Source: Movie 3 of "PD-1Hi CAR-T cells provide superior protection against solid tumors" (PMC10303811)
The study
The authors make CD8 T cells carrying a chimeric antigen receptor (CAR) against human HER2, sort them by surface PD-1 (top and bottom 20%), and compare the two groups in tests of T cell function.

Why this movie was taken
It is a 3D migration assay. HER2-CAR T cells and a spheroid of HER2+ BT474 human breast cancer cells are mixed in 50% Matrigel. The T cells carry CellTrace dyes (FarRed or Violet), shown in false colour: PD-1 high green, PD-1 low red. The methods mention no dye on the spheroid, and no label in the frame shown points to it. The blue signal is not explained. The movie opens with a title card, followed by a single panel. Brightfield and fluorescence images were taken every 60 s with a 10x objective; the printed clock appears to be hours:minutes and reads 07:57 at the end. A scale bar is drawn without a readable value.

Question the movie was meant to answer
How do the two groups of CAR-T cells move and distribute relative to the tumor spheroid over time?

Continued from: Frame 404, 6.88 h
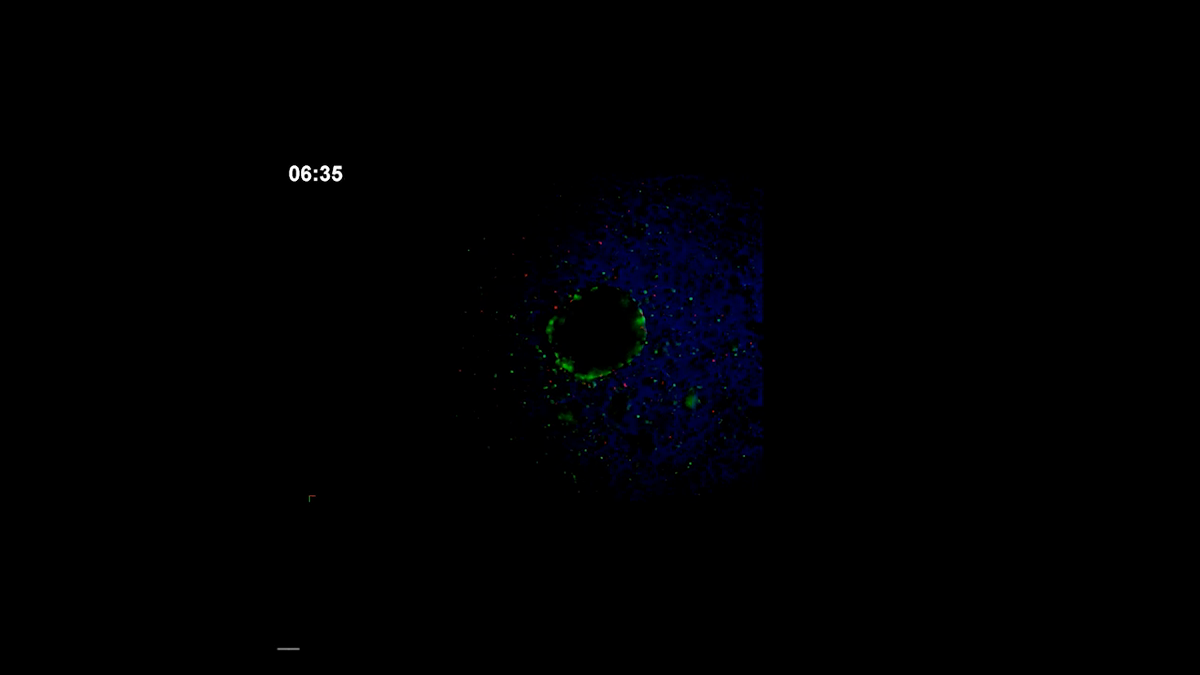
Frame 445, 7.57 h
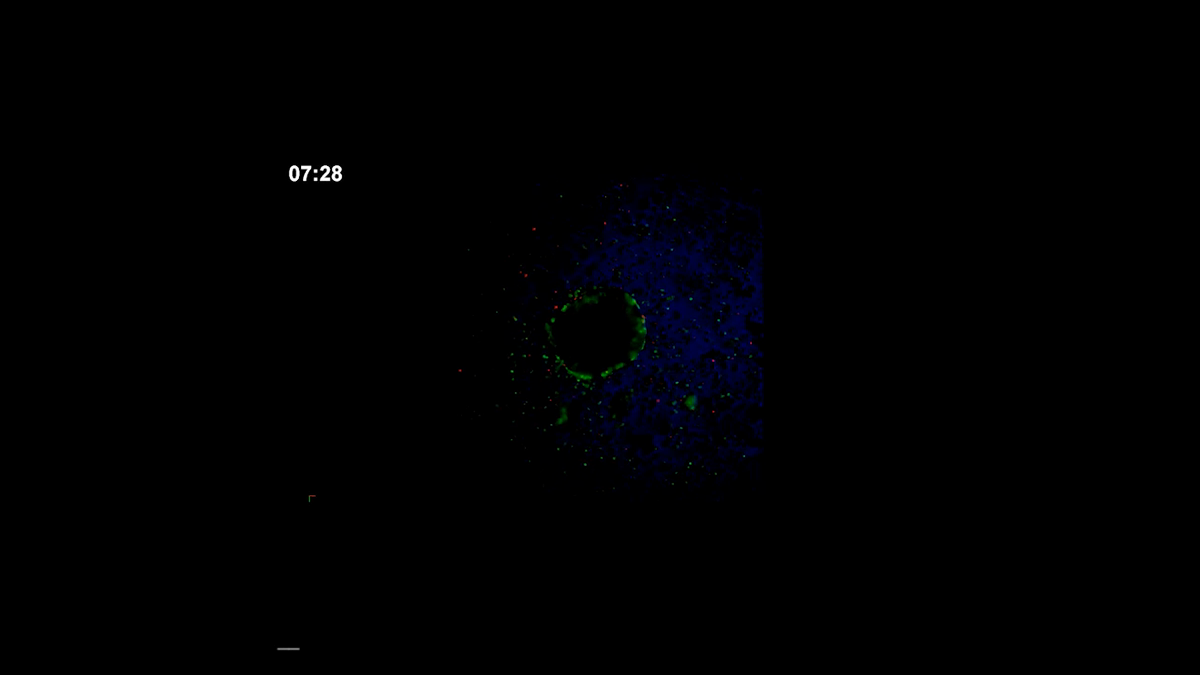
The CAR-T cuff is redistributing along the tumor surface while staying almost closed and mainly PD-1 high. The lower-left cluster shrinks early, and by 07:28 the lower band has split into short segments. The right edge keeps its row of patches, the upper-right patch brightens by about 07:19, and from about 07:11 diffuse PD-1 high signal appears inside the top rim, reaching over a third of the way to the centre by 07:28. Retained cells sliding between HER2-bearing tumor cells, with some turnover, could do this, but focus changes could also contribute.

PD-1 low cells thin out on the rim but do not leave it. Several lie along the left, top and lower edges at 06:44, partly overlapping PD-1 high signal, and most of these are gone by 07:20. A PD-1 low signal stays on the right rim throughout, as though held there, and others form a narrow streak along the upper left around 07:05, as cells crawling along the surface would. One PD-1 low cell just outside the upper left stays put throughout.

The signal inside the top edge could be early entry or cells on the upper or lower face of the sphere, which a single focal plane cannot separate. The centre stays unlabelled and the spheroid keeps its size.

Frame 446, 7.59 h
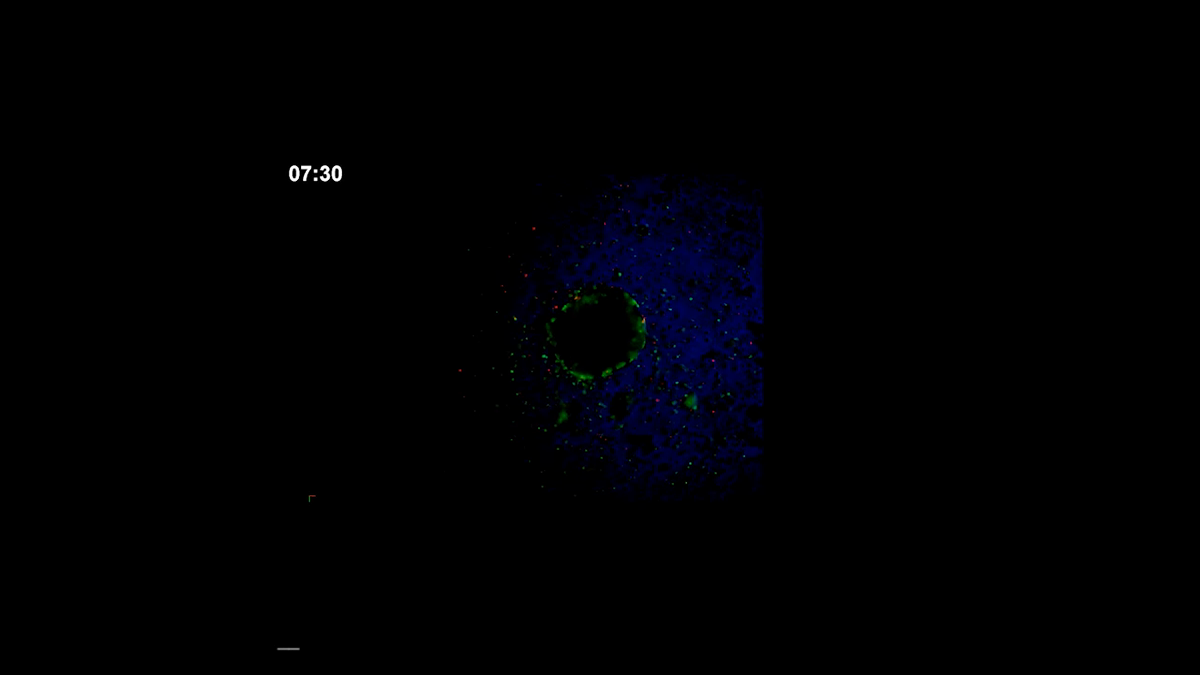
The CAR-T cuff is essentially stable over these two minutes: PD-1 high cells keep the same segments and gaps around the tumor surface, as expected if CAR–HER2 contact holds them there. Cells in the surrounding gel are less settled. Many small ones change position or appear, including a PD-1 high cell just above the spheroid, through crawling or entry into focus. The two largest PD-1 high patches below the spheroid and several PD-1 low cells stay put.

PD-1 low cells also remain at the upper-left and right rim, where their signal now overlaps PD-1 high signal more strongly. Cells of the two groups may be touching or stacked on the curved surface, and most earlier overlaps later faded.

The unexplained signal strengthens without matching cell transport. The central core stays unlabelled and the spheroid keeps its size.

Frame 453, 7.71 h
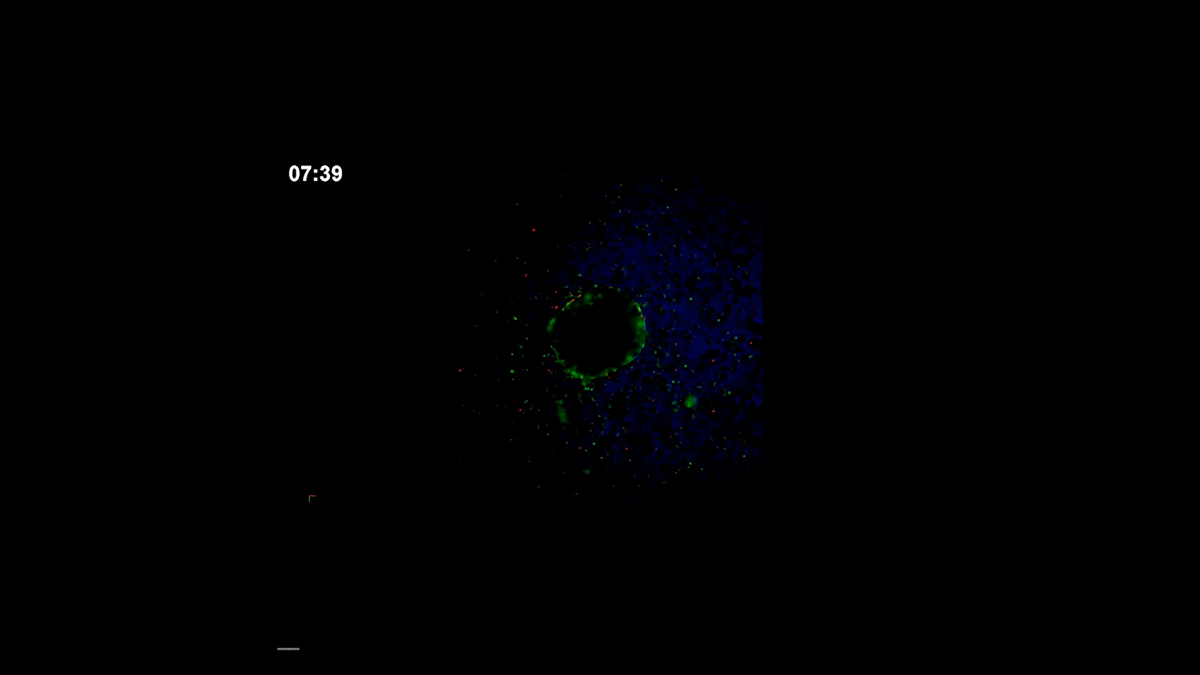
PD-1 low CAR-T cells at the upper-left rim appear to spread along the tumor surface. Their compact overlap with PD-1 high signal persists until 07:33, then becomes a narrow streak following the rim from 07:36 to 07:39. One cell may be elongating as it crawls, or several may be lining up. Either fits cells that stay motile while touching HER2-bearing tumor cells, though stacking could explain the shared signal. The right-rim overlap weakens to small spots by 07:36, so it shows no stable pairing.

PD-1 high cells still dominate the cuff but keep rearranging. Those just outside the lower rim gather into a short chain touching it by 07:36, perhaps new arrivals or detaching cells, and the left-rim patch broadens. The lower-left gel patch lengthens without leaving its site, so its cells are probably shifting within a cluster or through focus.

The unexplained signal dims without matching cell movement. The core stays unlabelled and the spheroid keeps its size.

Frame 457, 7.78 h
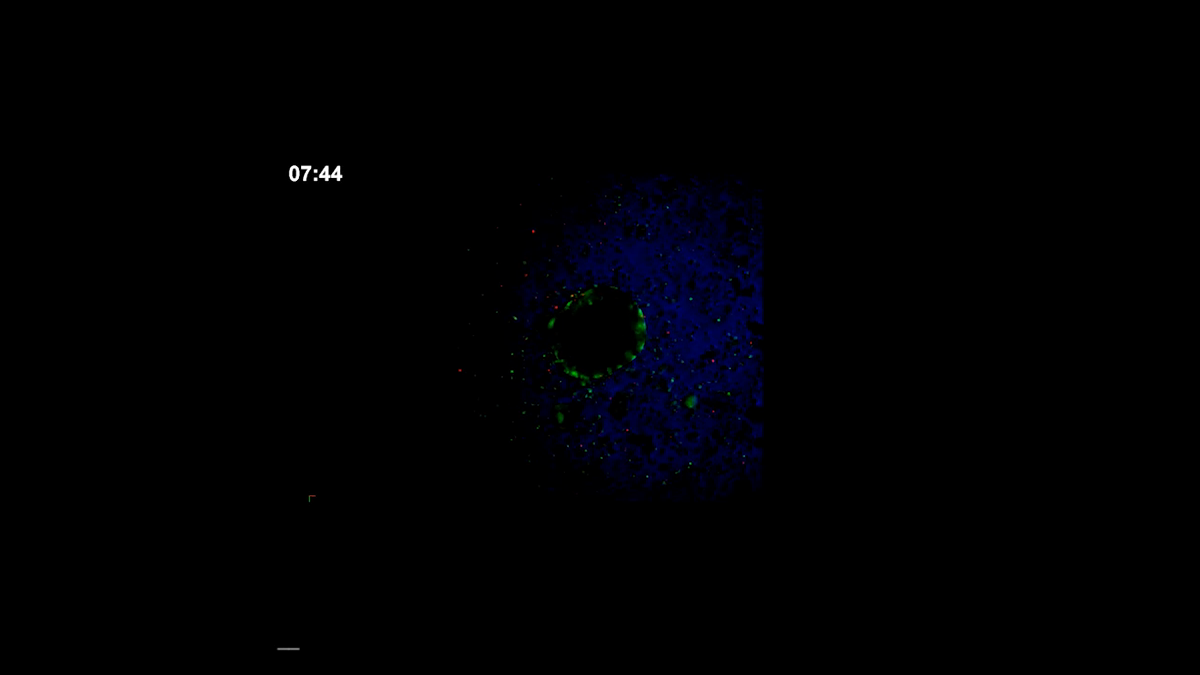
The PD-1 low CAR-T cells at the upper-left tumor surface hold there but rearrange. Their streak separates into two or three spots by 07:41, still mixed with PD-1 high signal, and small mixed spots remain at 07:44. My last note's elongating cell is therefore less likely than several cells lined up along the rim, which then slid apart or partly changed depth. The PD-1 low cell just outside this rim again stays put, and a faint PD-1 low spot remains on the right rim.

PD-1 high cells keep the cuff in place, consistent with CAR–HER2 retention, but the lower band looks more broken into separate segments by 07:44. The chain below it loosens into scattered spots without clearly joining the rim, so arrival is not shown. The lower-left gel patch also shrinks, and many gel cells fade while the unexplained signal strengthens, so a focus or intensity change probably contributes. The core stays unlabelled and the spheroid keeps its size.

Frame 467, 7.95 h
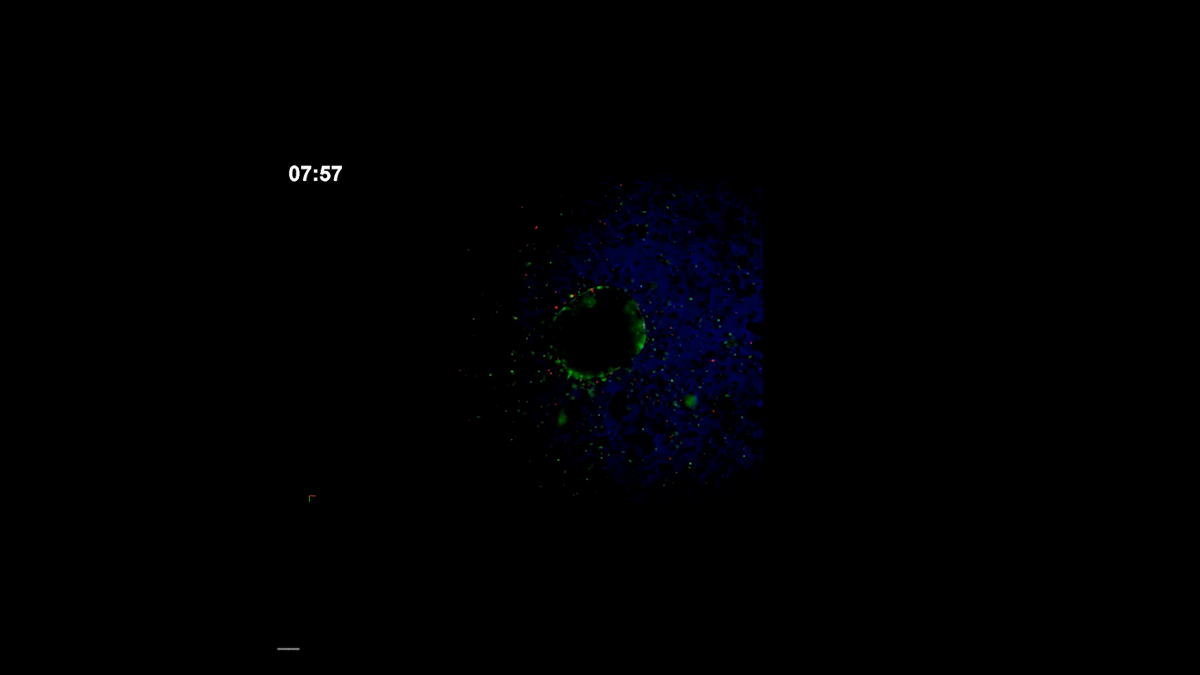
The CAR-T cuff ends the movie mainly PD-1 high and still rearranging along the tumor surface. PD-1 high signal merges again along the lower and lower-left rim by 07:50 and persists, while the left-rim patch fades, leaving that side sparse. Cells sliding between HER2-bearing tumor cells, turnover or a focus shift could explain both.

PD-1 low cells stay at the upper-left rim, spread further along the top from about 07:53, partly overlapping PD-1 high signal, and remain faintly on the right rim; a few lie just outside the lower left. PD-1 low cells are therefore held at the tumor too, but as scattered cells and not as a layer.

PD-1 high patches inside the right and top edges persist, and one becomes clearer at the upper right. Together this signal covers about 9% of the interior and reaches about two fifths of the way to the centre, fitting early entry or cells on the curved surface. The centre stays unlabelled and the spheroid shrinks by no more than 2–3%.

Over eight hours PD-1 high rim signal about doubles, while PD-1 low signal peaks at a similar gain around 02:43–03:20 and returns near its start. Measured against the emptying gel, both are enriched at the rim, PD-1 high about sixfold and PD-1 low about fourfold. In the gel about half of tracked PD-1 high cells move more than a cell width in 12 minutes, against roughly a quarter to a third of PD-1 low cells. Deep infiltration and killing are not shown, and unequal dye brightness or seeding could exaggerate the group differences.

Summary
HER2-CAR CD8 T cells crawl through Matrigel and recognise HER2 only on contact, so in this assay they must first find the BT474 spheroid and then stay there. At clock zero both sorted groups surround the presumed, unlabelled spheroid, with about two in-focus PD-1 high cells for each PD-1 low cell, in the gel and at the rim alike. Within 40 minutes both groups form beaded rows along the rim, and by 01:23 the lining is patchy and thicker. PD-1 low rim signal peaks around 02:43–03:20 at about twice its start, then falls back. PD-1 high signal keeps building: clusters by 04:00, an almost closed ring by about 05:17, and a maximum around 06:10–06:35, over two and a half times the start. The cuff then rearranges but persists, and cells of both groups slide along the tumor surface. Meanwhile in-focus gel cells fall by about 60% for PD-1 high and over 70% for PD-1 low. Stationary PD-1 high cells keep their brightness, so dye dimming does not explain that group's loss; cells reach the tumor or leave the focal plane. Gradual arrival with CAR–HER2 retention fits the build-up; chemokine recruitment is possible, but no directed stream is visible. The centre stays free of visible label and the spheroid shrinks by no more than 2–3%, so neither deep infiltration nor tumor loss is shown.

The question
The movie answers partly. PD-1 high CAR-T cells accumulate more at the tumor surface: they cover about 12% of the rim at clock zero, 31% around 06:10–06:35 and 27% at the end, against about 2.5%, 4% and 3% for PD-1 low, which reach 6% near 02:30 and 05:00. PD-1 low cells are also held there, at the upper left nearly throughout and along the lower rim from about 04:40 to 06:20. Relative to the emptying gel, both groups are enriched at the rim, PD-1 high about sixfold and PD-1 low about fourfold, so the difference is one of degree. In the gel PD-1 high cells are more mobile: about half of those followed for 12 minutes move more than a cell width, against roughly a third of PD-1 low cells early and a quarter later. A gap remains when cells of similar brightness are compared, though it is less certain late, when few PD-1 low cells are left. PD-1 high cells that move show at most a faint inward bias after about 02:45. Unequal seeding, dye brightness or depth could still exaggerate the differences, and one spheroid cannot show reproducibility.

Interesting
1. Search, more than retention, may separate the groups. PD-1 low cells move less in the gel, yet at similar brightness the two groups are followed on the rim for similar times. PD-1 marks activation as well as exhaustion, and in tumor slices T cell motility rises with exhaustion markers (PMC9180731); PD-1 high cells here may simply be the more activated ones, while the PD-1 low group may include more resting or damaged cells. Confidence is moderate for the mobility gap and low for the cause. Dye swaps, a viability dye, 3D tracking and HER2-negative spheroids would test this.

2. PD-1 high signal inside the rim grows from about 2% of the interior at 04:00 to 9% by 07:28, reaching about two fifths of the way to the centre at the top by 07:57, while PD-1 low signal there stays sparse. Cells may be entering the outer tumor layers. Confidence is low: cells on the upper or lower face of the sphere would look similar, and dense tissue could hide deeper ones. Light-sheet imaging or cleared sections would decide.

3. A large PD-1 high patch below and right of the spheroid stays put from clock zero to 07:57, slowly dimming. It could be a T cell cluster held by LFA-1–ICAM-1, attached tumor fragments or dying cells. I am confident it stays, but not what it is. Viability dye, tumor labelling and LFA-1 blockade would distinguish these.

